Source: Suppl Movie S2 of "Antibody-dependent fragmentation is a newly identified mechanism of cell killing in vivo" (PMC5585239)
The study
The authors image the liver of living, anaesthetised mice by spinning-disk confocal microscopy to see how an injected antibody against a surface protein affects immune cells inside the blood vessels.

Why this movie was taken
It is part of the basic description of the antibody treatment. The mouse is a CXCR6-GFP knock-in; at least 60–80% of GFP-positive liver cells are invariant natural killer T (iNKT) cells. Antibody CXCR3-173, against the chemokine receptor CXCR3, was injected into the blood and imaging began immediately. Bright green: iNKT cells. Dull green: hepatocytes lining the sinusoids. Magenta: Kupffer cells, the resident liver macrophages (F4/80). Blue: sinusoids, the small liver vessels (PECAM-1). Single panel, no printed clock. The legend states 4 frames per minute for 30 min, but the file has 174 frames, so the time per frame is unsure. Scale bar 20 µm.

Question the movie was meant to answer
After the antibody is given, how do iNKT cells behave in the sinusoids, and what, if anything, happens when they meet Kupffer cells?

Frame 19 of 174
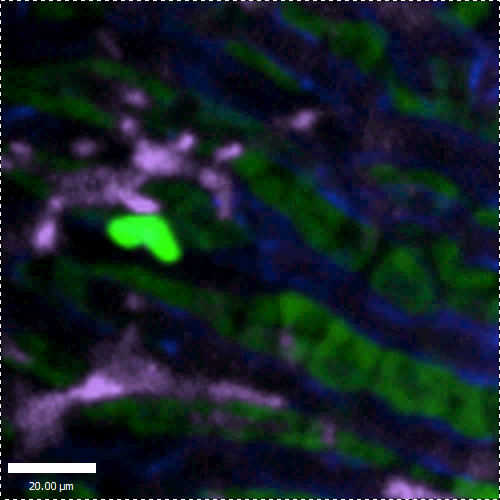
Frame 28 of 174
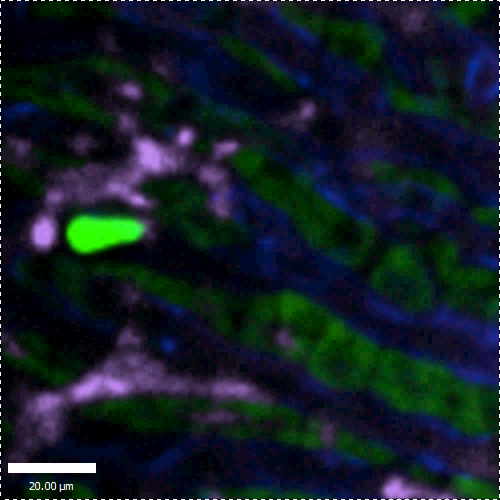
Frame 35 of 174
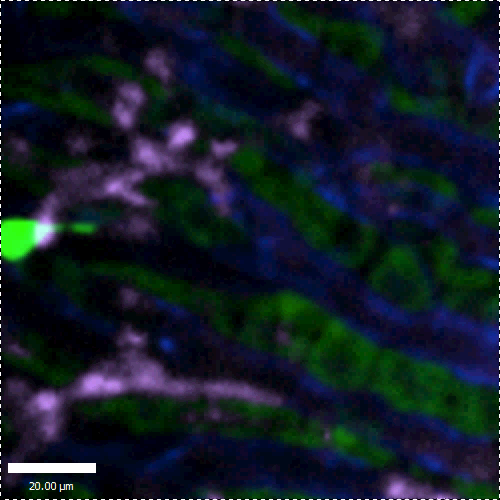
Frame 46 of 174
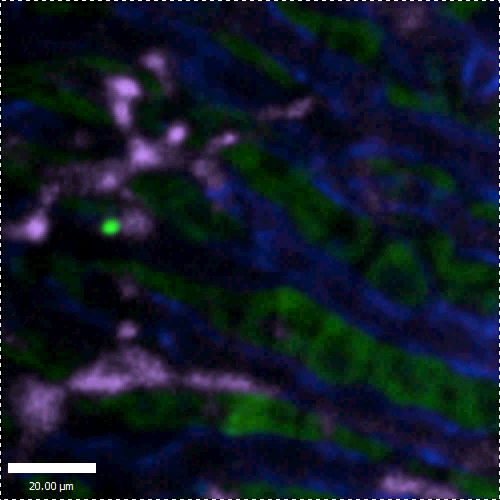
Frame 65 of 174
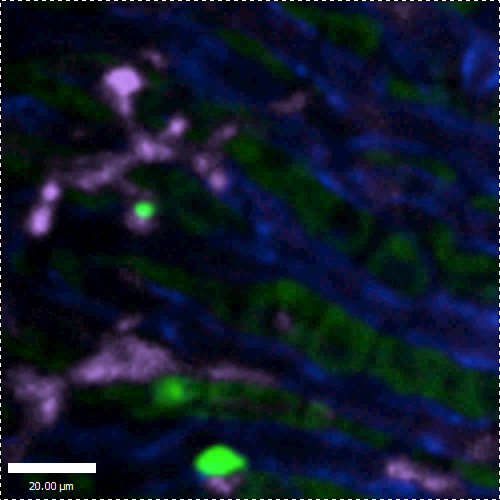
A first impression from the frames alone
A patrolling iNKT cell loses its rear, and the Kupffer cell appears to keep the piece while the cell crawls on. Frames show: the first bright cell squeezes past the knob, its rear thins to a strand by frame 35, and a separate GFP-positive piece remains by frames 40-46 while the body leaves the field. The piece then settles at an F4/80-positive patch. Established: macrophages with Fc receptors can strip antibody-coated membrane from other cells. Inference: the piece is several micrometres wide, so this may be removal of a cytoplasm-containing uropod rather than only a patch of membrane. A cell that loses this much volume and still crawls differs from both phagocytosis and simple receptor removal. The escaped cell's later fate is out of view.

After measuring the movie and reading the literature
Kupffer cell keeps a crawling cell's tail
A liver macrophage ends up holding a small piece of the rear of an antibody-treated immune cell as that cell crawls away, which is what the source paper itself reports and tests with controls.

What cannot be tested here comes first. This movie has no Fc receptor manipulation, membrane dye or depth, so it cannot show why the tail breaks or whether the piece is eaten. Those tests are in the source paper.

The event is real. In the movie, 2 of 3 in-focus passes under one Kupffer cell leave a GFP-filled piece; on the third pass a beaded tail forms but is taken back. In the reported event the rear lies at a faint F4/80 patch, thins as the body squeezes past the knob, and loses its in-plane neck at about frame 37. Because a thin, nearly broken neck in the third pass was later recovered, the gap alone is weak. The better evidence is that the piece reverses and stays on the Kupffer cell to frame 174.

The piece is 2-4 µm across, about 2-5% of the donor's volume under a spherical assumption. The reader's "loses this much volume" is too strong. The break lies about 13 µm from the patch where the piece settles. The piece then moves about 14 µm back, opposite to the donor. I first reported no steady drift; a direct check found 2.7 µm of upward drift, which removes the upward part of that path but not the return itself. Blood flow is not excluded, and no tether was resolved.

Movie S3 repeats the behaviour; S4 is a crop of S3. Isotype movie S5 gave no tracked piece, with one Kupffer contact followed closely. In S8, with deglycosylated antibody, no separation was seen; its small tracks were whole cells near the edge of focus. Untreated S1 has one unexplained small GFP object.

The best explanation is the authors' antibody-dependent fragmentation. PMC5585239 reports pieces a few microns wide torn from the trailing end of crawling cells that stay motile. It counts about 5.5 events per field against none with isotype, and shows dependence on Kupffer cells, Fcγ receptors, crawling and antibody glycosylation. A 3D image shows a tail attached to a Kupffer cell. The authors separate this from phagocytosis and trogocytosis. The S2 legend announces a single fragment.

Nothing in the finding as written is new. What is left is the return of the detached piece, 2 of 2 pieces on one Kupffer cell, with flow uncontrolled. I score it low.

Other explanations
1. Ordinary shedding of a stretched tail, captured later, about 0.06. For: break away from clear F4/80 signal; a beaded tail in the third pass without loss; S1 object. Against: no persistent piece in S5, no separation seen in S8; arrested cells lose none.
2. Out-of-plane link or tip of another cell, about 0.02. For: single plane; thin, dim necks occur in pass 3. Against: reversal and persistence to frame 174.
3. Flow or drift causing the return. Drift explains the upward 2.7 µm but not the rightward 14 µm. Flow is untested: its direction is unknown. For retrieval rather than flow: steady speed, stopping at the patch, second piece moving in another direction; these are weak.
4. Membrane-only trogocytosis, about 0.02. Against: a 3-4 µm piece filled with GFP; the authors reject it on size. Partly a matter of definition.

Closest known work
Nearest: PMC5585239 (opened), the source paper: same event, same movies, and most of the proposed tests. Left over: the path of the piece after separation.
PMC5048169 (opened, passages): Kupffer cells engulf whole antibody-coated circulating B cells; differs in whole-cell uptake.
PMC12716991 (opened, passages): macrophages nibble or engulf antibody-coated cells depending on target tension; trogocytosis defined there by surface without volume signal.
PMC8161413 (opened, passages): trogocytosis review.
PMC9326535 and PMC10431918 (abstracts only): FcγR trogocytosis in liver endothelium; uropod detachment in neutrophils.

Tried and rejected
My earlier statement of no steady drift: wrong, about 2.7 µm upward. Visible F4/80 tether: line signal is close to that 8 px above, so not resolved. GFP loss by intensity: donor saturated. Piece shrinkage as digestion: cannot be separated from focus and the stage jump at 80-81. New Kupffer process formed by contact: rejected, the patch position already had signal of 28-70 before the cell reached it. S8 small tracks as control fragments: whole cells at the edge of focus. S4 as a repeat: a crop of S3. S1 round object: unexplained.

